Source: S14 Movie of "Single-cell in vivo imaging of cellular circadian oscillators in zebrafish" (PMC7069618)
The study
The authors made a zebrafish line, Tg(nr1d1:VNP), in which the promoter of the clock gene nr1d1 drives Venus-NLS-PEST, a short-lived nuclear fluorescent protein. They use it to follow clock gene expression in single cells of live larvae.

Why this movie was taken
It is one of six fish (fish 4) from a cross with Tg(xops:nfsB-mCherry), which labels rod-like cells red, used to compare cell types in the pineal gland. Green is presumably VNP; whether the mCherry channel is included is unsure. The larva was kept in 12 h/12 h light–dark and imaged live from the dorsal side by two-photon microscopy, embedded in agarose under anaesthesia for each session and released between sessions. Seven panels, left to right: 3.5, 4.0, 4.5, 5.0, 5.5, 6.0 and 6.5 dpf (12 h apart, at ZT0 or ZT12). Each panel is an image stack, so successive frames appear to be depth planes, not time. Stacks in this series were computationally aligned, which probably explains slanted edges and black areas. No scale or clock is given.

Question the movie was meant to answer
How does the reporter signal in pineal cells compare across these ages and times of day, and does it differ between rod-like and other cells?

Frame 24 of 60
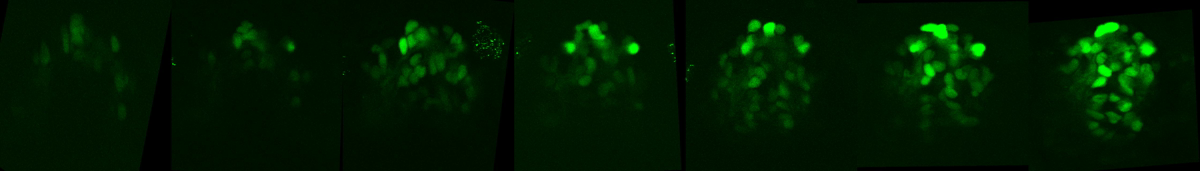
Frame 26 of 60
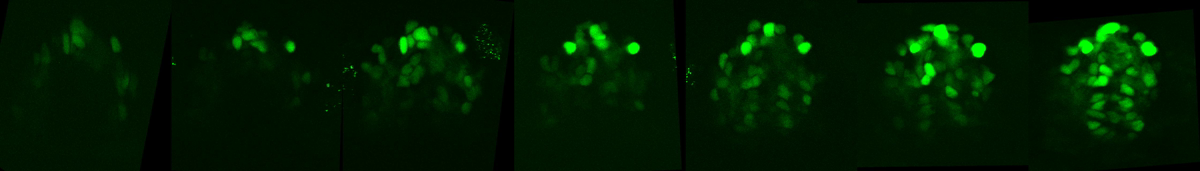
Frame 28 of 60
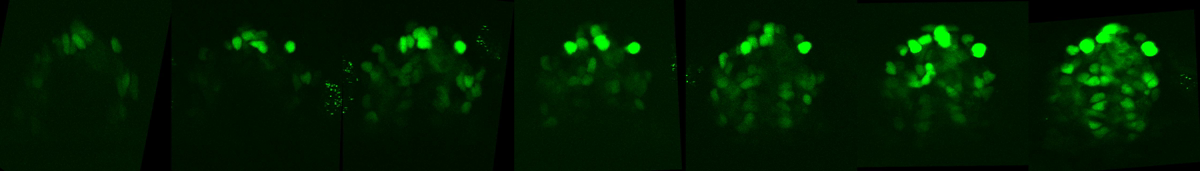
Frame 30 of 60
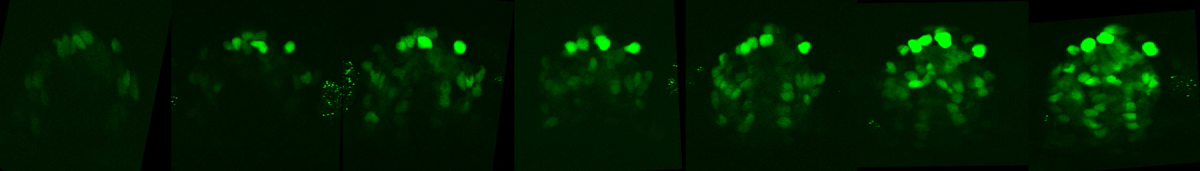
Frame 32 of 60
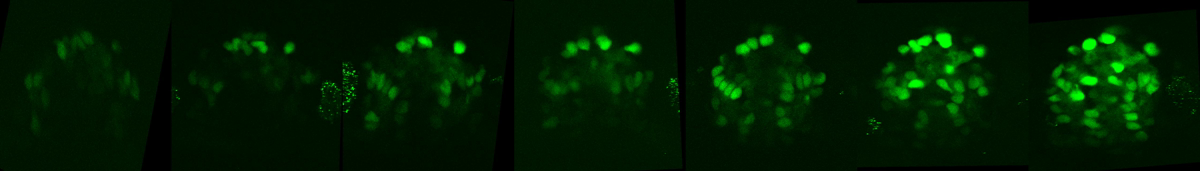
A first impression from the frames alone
Near-mirror-image pair of cells leads nr1d1 reporter output. A strong round nucleus recurs on each flank at about the same depth from 4.0 to 6.5 dpf, with dimmer candidates at 3.5 dpf. Recurrence over six sessions suggests two stable, identifiable cells rather than random expression noise. Inference: they are early-born cells or a distinct type such as a projection neuron or particular photoreceptor, so pineal clock output may have a stereotyped spatial plan. Transgene variegation could create stable bright cells but would not predict mirror positions in other fish.

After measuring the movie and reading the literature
Two steadily bright pineal cells face each other
In one fish two nuclei on opposite sides of the upper part of the pineal gland are already bright at day 4 and stay bright, but they are only two of eight such cells and none of five other fish clearly has a matching pair, so they most likely belong to the early-brightening group of cells the paper already describes.

The test that would settle the identity of these two cells, rod marker in the same nuclei, cannot be run: the movie has no usable mCherry, only edge echoes of green. The test that could be run, recurrence in other fish, came out against a fixed pair: clear in 0 of 5 movies opened, borderline in two, absent in three.

What is seen is narrower than the first reading but real. Two round nuclei sit on opposite flanks of the upper part of the gland at nearly the same depth, in all five panels from 4.5 to 6.5 days. The right cell is clear from 4.0; the left is displaced at 3.5 and 4.0, so its identity there is probable only. From 4.5 days both are at the display ceiling, so their later constancy cannot be measured.

They do not lead alone. At 4.0 days eight nuclei stand out, at 205 to 107 units, the next being 62; the flank cells rank first and third. All eight rise between dusk at 3.5 and dawn at 4.0 days, against 5 of 22 other nuclei, and six of eight stay bright afterwards. In the five other movies 34 of 40 early leaders stay bright. The early rise is less general: 30 of 40 leaders, only 2 of 8 in S11, where all were clipped, and in S12 18 of 31 other cells rise too.

The source paper already describes such a group. Its rod-like cells rise steeply by 4.0 days and flatten (Fig 3f,g), and its 5-day series has a high-baseline, low-relative-amplitude cluster (Fig 4). But Fig 3f also shows many individual non-rod cells equally bright, so I put both cells being rod-like at only about 40%.

Mirror placement is weak evidence here. Eight random nuclei contain a pair this symmetrical in 14% of draws. Rotating each fish's bright cells about the gland centre gives this fish P 0.05 to 0.11; across six fish one of four settings reaches 0.046 and the others 0.25 to 0.38, although planted symmetry was found in 20 of 20 runs. Some random-nucleus tests were stronger (P 0.02 here and in S5), but they ignore clustering of bright cells.

Cause is untested: cell type, birth order and insertion effects, which the authors concede, all remain possible. The nearest outside paper opened, PMC6372210, finds that most pineal photoreceptor subtypes do not occupy a specific region. What remains unreported is the placement of two bright cells in one fish, and it does not clearly repeat.

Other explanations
1) Stereotyped pair of identifiable cells (about 8%). For: stable in this fish; borderline positions in S5 and S11. Against: absent in 3 of 5 movies; rotation-null mirror test P 0.05-0.11 in this fish and Fisher over the other five fish 0.077, 0.57, 0.70, 0.54 in four settings, while planted symmetry was found in 20 of 20 runs.
2) Loose bilateral zoning of the early-bright group (about 10%, may coexist with the best explanation). For: Fisher over six fish 0.046 in one of four settings, and random-nucleus null P 0.02 in this fish and in S5, 0.05 in S13. Against: the other three settings give 0.25-0.38, and the random-nucleus null ignores clustering.
3) Insertion position effect or variegation (about 10% as main cause). For: conceded by the authors and raised by a reviewer; fish-to-fish scatter fits. Against: rod enrichment among high cells in Fig 3g. Not testable without a second insertion.
4) Projection neurons (under 5%). 94% of VNP overlaps aanat2; no marker on these two cells.
5) Artefact such as copied panels or a ghost (under 2%). Against: the positions shift between panels and the dim and bright cells change differently. Clipping flattens later values but does not create the pair.

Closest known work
PMC7069618 (source, opened): nearest. Same early, bright, high-baseline group and its rod-like enrichment; gives no left-right positions. PMC6372210 (opened passages): pineal photoreceptor subtypes arise in sequence and mostly do not occupy a specific region, parietopsin cells being more peripheral; opsin mapping, not a clock reporter; no fixed pair in the passages read. PMC4958332 (opened passages): counts rods, cones and projection neurons, Nr2e3 needed for pineal rods; no clock reporter. What is left as new: only the position of two bright cells in one fish, which does not clearly repeat.

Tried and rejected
A strict speckle mask lost nuclei, including the right cell at 4.0 dpf; replaced by a looser mask and local-maximum traces, which can hop to a brighter neighbour (one of the eight leaders here traces 135, 20, 195, 30). mCherry sought in red: only edge echoes of green. Random-nucleus mirror test: best pair at 5.0 dpf P 0.00-0.02, at 4.0 P 0.14-0.26, at 4.5 P 0.07-0.18; the 5.0 ranking is clipped and that null ignores clustering, so the rotation null was preferred. 'No dip at 5.0' is uninformative: leaders are clipped, and 57/76 dim objects in S5 also show none. Depth step unknown; 2 px per frame assumed. Many settings tried, so single P values near 0.05 carry little weight.

